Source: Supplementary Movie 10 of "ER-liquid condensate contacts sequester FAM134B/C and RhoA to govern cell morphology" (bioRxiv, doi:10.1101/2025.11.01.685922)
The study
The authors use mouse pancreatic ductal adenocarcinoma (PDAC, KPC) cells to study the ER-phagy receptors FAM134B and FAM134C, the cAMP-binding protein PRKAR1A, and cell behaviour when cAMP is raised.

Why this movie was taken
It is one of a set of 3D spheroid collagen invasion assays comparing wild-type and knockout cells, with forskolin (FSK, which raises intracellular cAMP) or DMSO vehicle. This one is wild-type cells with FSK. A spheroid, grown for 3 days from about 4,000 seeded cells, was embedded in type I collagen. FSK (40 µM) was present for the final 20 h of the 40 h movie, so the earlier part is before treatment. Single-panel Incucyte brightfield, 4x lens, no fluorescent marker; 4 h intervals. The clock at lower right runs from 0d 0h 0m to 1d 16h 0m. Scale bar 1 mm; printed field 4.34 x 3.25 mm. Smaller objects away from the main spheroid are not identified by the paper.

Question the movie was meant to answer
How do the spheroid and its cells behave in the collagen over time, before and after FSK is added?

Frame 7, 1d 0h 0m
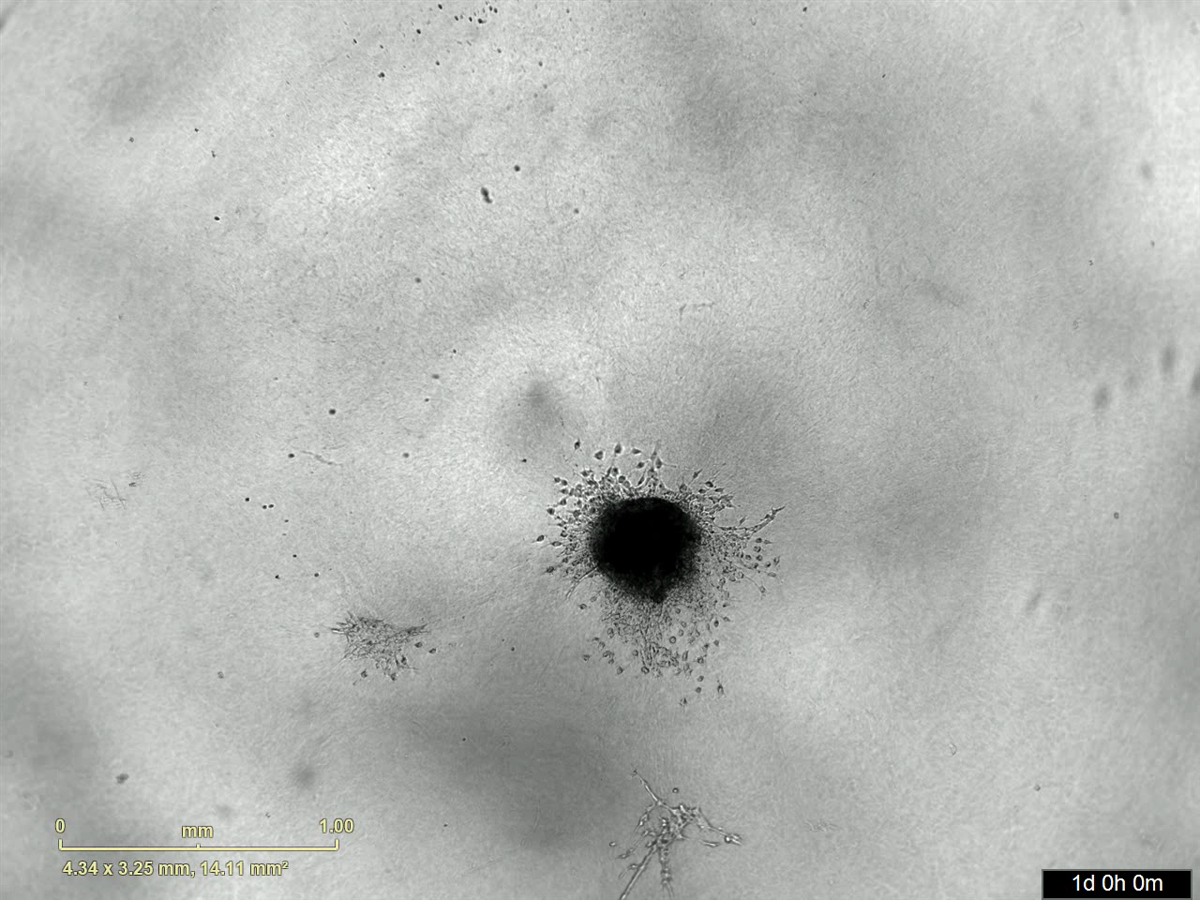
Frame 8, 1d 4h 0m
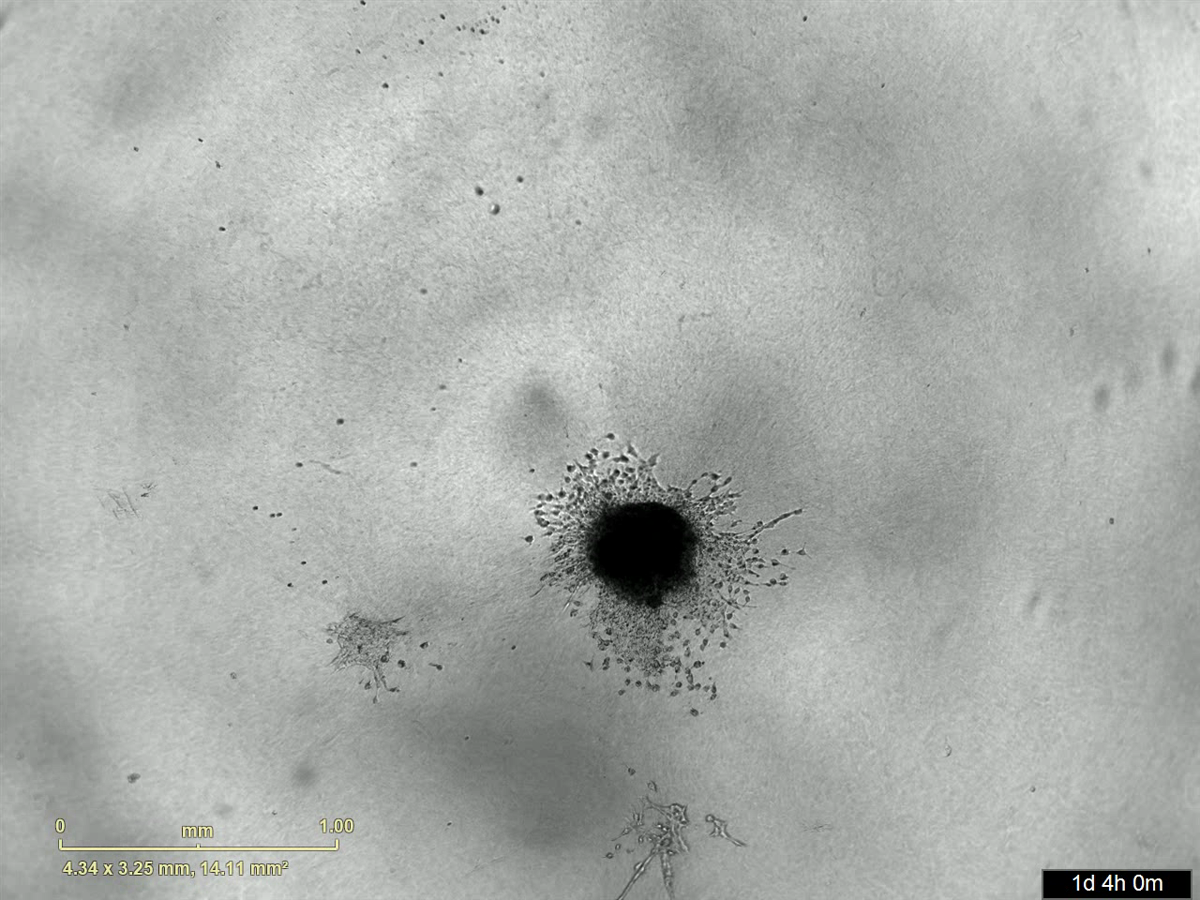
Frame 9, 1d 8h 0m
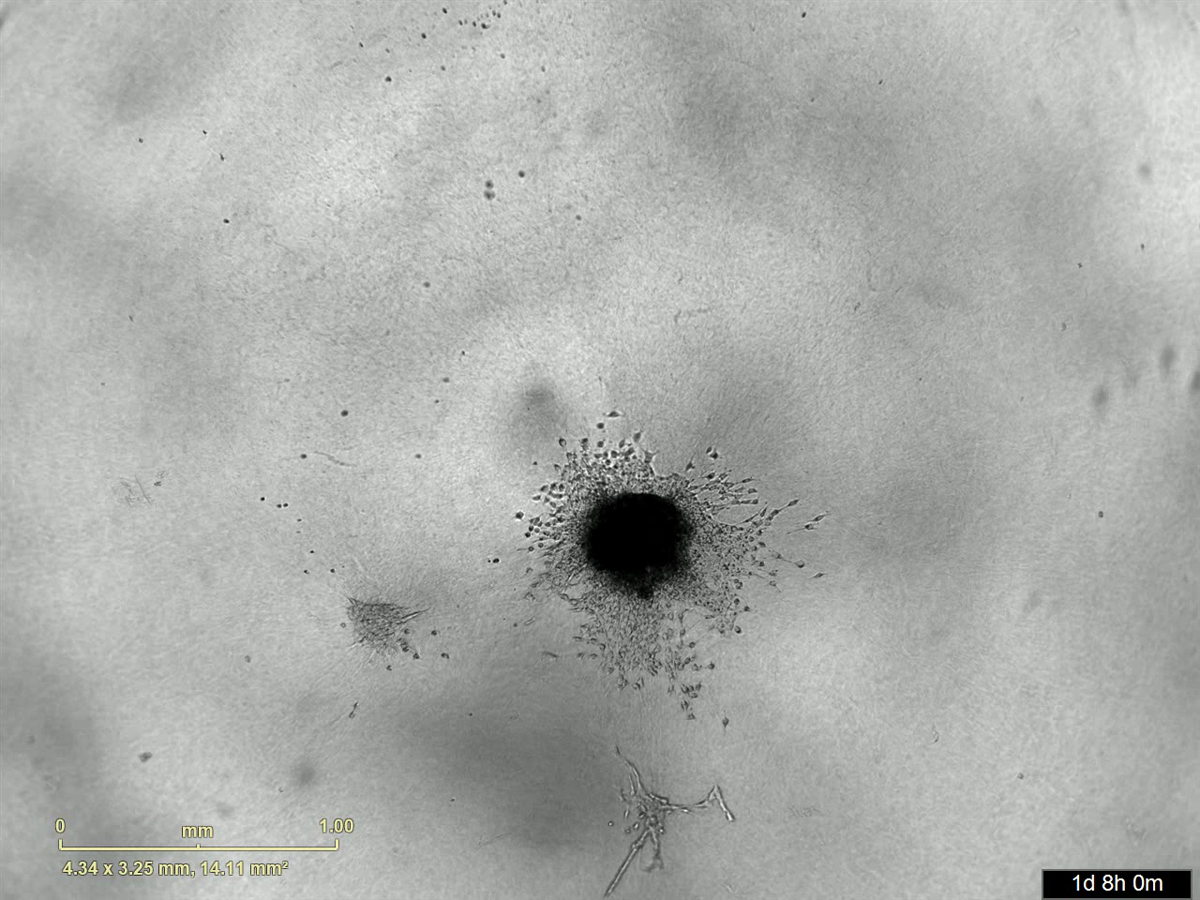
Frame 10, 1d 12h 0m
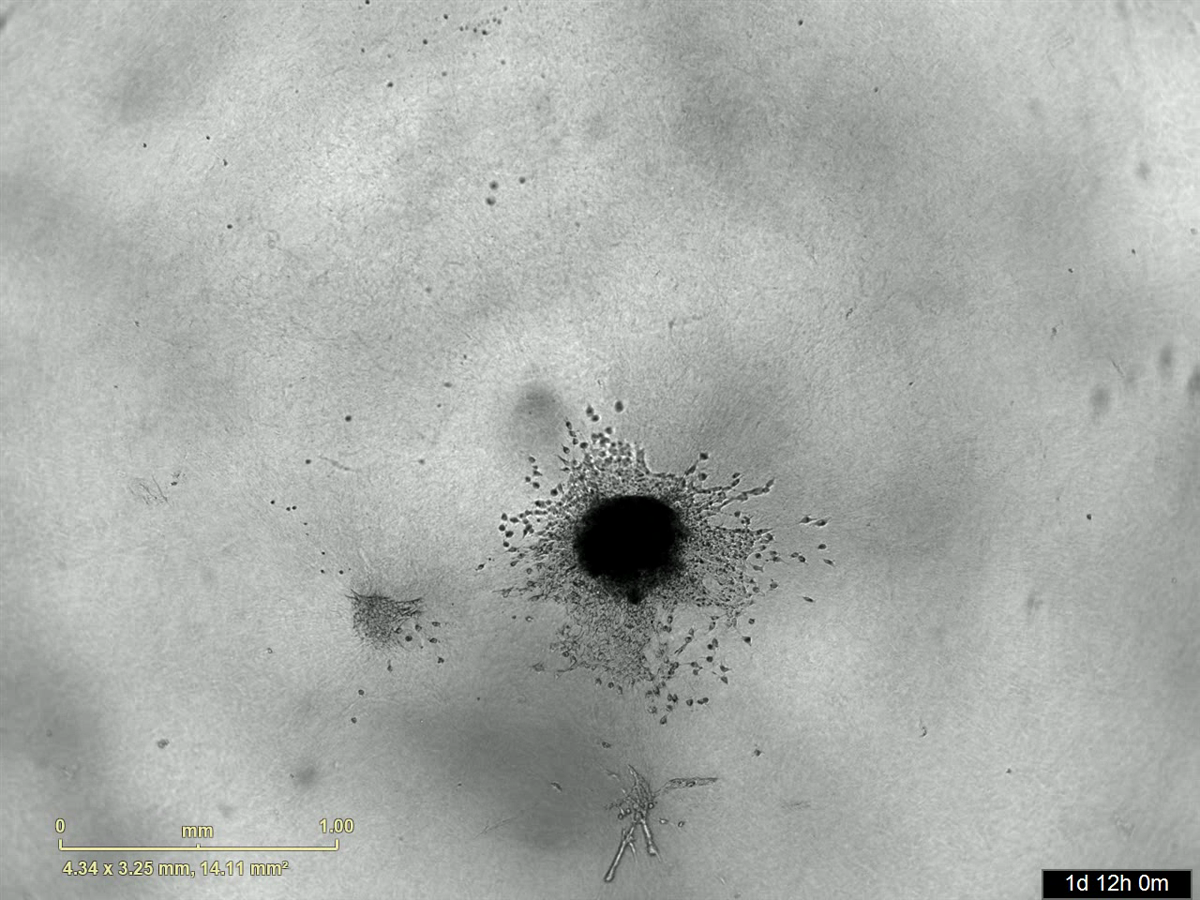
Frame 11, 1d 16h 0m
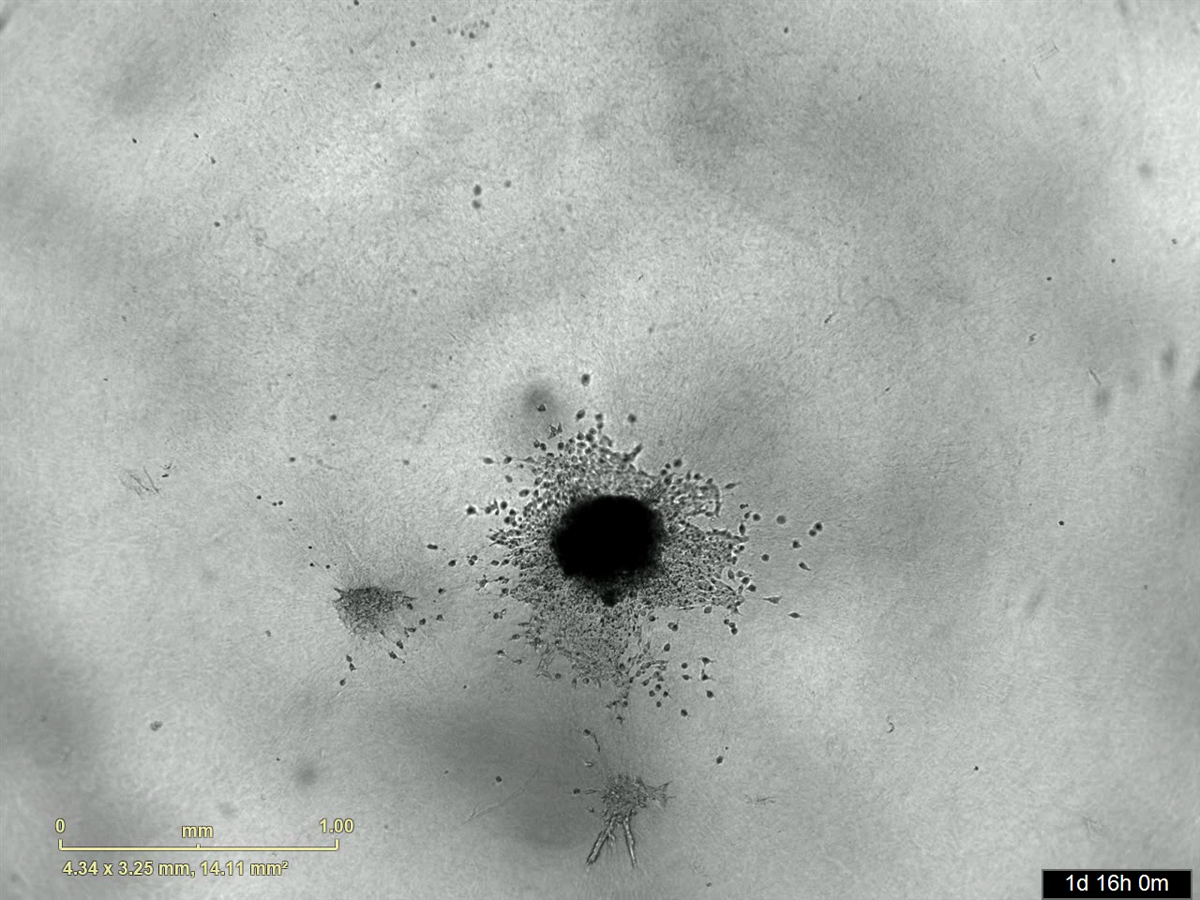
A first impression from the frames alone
One spheroid produces two invasion textures at once: a continuous fine mesh on one side and separate compact cells on the other. Frames: from 1d 0h the lower halo becomes a dense, fine-grained, nearly continuous carpet. The upper and left halo is made of discrete dark bodies with short tails. Both persist to 1d 16h, and discrete cells also lie beyond the lower carpet. Knowledge: tumour cells form sheets on flat or stiff interfaces and scatter as single cells within fibrous gel. Inference: the carpet may be cells spreading along the gel-plastic interface or another plane, while the discrete cells are truly inside collagen. Alternatives are regional differences in collagen density, or two adhesion states in one clonal line. If the carpet lies on an interface, projected halo width mixes 2D spreading with 3D invasion, which would affect any wild-type versus knockout comparison. The notes mention the mesh but not this possibility.

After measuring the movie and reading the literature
Sheet and single cells leave one tumour spheroid
One pancreatic tumour spheroid in collagen put out joined sheets of cells and loose single cells together; its two sides look different, but the movie cannot show whether depth, focus, timing or surroundings cause this.

Tumour spheroids in collagen can invade as joined sheets or as separate cells. The first reader saw both around one wild-type KPC spheroid given forskolin and proposed that the sheet crept along the plastic while single cells were truly in gel. The test that would decide this, a z-stack, cannot be run on a single-plane 4x movie, so depth is untested here.

The contrast is visible. From 1d 0h a fine-grained lobe fills the region below the core, with dark compact cells above and left. Texture is finer below in 5 of 5 frames, 1.4- to 3.1-fold. It is not a clean partition. Compact-body density is higher upper-left than below in 4 of 5 frames, but straight up in only 1 of 5. By 1d 16h the upper side has its own filled, defocused sheet, and the lower lobe itself began as strands and loose cells. The texture index also differs between sides in the almost purely sheet-like DMSO spheroid, in 7 of 7 frames, so alone it does not mark two modes. The strong mix appears in 0 of 3 other spheroid movies, all of other conditions.

Focus probably contributes. In Movie 11 one continuing sheet turned from fine to coarse in 4 h when focus changed, a 1.3- to 1.9-fold swing. But in Movie 10 the contrast exceeds that in 2 of 5 frames; it is greatest at the last frame, when single-cell profiles on the two sides have converged; and gel sharpness, which I tried as a depth cue, fails in two control movies. My reading, at about 55%, is mixed-mode invasion with sides at different stages and probably heights.

The interface idea stays open at about 25%. Spheroids are spun down beneath collagen. Yet the wells are low-attachment, and sheets form nearly all round two other spheroids. A gel slip relative to fixed marks rests on weak matches, and carpet tracking failed.

The paper already shows coexistence: Fig. 7H WT+FSK has a cohesive lobe and breakaway cells, scored in 7I-J; Fig. S7H is similar with adrenaline. It does not discuss sides, depth or interface. The collective index is projected area, so the caveat stands in principle, with no evidence that it biases genotypes.

The nearest paper, PMC13768457, reports planar spreading near the substrate and radial protrusions higher in one spheroid, with the same ambiguity. PMC10753497 shows interface sheets and gel strands; PMC8564056, coexisting collective and scattered phases. What is left as new is only the sided arrangement in one spheroid, so I score it low.

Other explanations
1. Carpet on the plastic/gel interface, single cells in gel (first reader): about 25%, untested. For: spheroids are spun down in the plate under collagen; much of one sheet comes to focus together; such splits are known (PMC10753497, PMC13768457). Against or weak: the wells are ultra-low-attachment; sheets form nearly all round in Movies 9 and 11, which would need an interface all round, not on one side. Between 16 and 20 h core and left/top gel texture jumped about 70-95 px (about 250-340 um) while right-edge out-of-focus marks moved about 20 px; but match scores are weak (0.46, 0.29), left-strip blur itself moved about 38 px, and this precedes the carpet. Tracking the carpet failed (0.16-0.30). 
2. Regional collagen density or alignment: about 8%; not measured. 
3. Two adhesion states in one line: about 9%; no markers. Against stable states: the lower lobe went from loose to filled within hours. 
4. Pure display or compression artefact: about 3%; contrast lasts 5 of 5 frames.

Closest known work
Nearest: PMC13768457 (opened, passages). MDA-MB-231 spheroids in ULA round-bottom wells under matrix show planar 'spider-web' spreading near the ULA substrate and radial protrusions at upper planes of the same spheroid; it says matrix invasion and matrix-substrate migration cannot be separated. Same: assay type, two textures in one spheroid, same caveat. Differs: breast line, EHS/collagen matrix, z-stack, vertical not left/right, upper form multicellular rather than single cells. 
PMC10753497 (opened, passages): sheet-like migration along a collagen-collagen cleft, strands and occasional single cells in 3D gel, one spheroid. Differs: MV3 melanoma, engineered interface. 
PMC8564056 (opened, passages): coexisting collective and gas-like single-cell phases; scatter at 1-2 mg/ml collagen, collective at 3-4. Source gel is 3.38 mg/ml. Differs: breast cells, no side contrast. 
PMC7281339 (opened, passages): BxPC-3 pancreatic spheroids show collective and individual migration in collagen. Differs: human line, stellate co-culture. 
Left as new: only the left/right arrangement in one KPC spheroid and the local loose-to-filled change.

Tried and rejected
Patch tracking of carpet against gel or plate: correlation 0.16-0.30, uninformative. Isolated-object count: flat (18-29 across frames), includes background specks and misses merged cells. Filled-reach by sector: also counts crowded single cells (268 um already at 16 h, before the carpet); right equals lower at f11 (333 um each). Gel sharpness as a depth proxy: fails in Movies 9 and 11. Scattering before FSK: not claimed, because handling between 12 and 24 h makes the 16 h frame ambiguous.

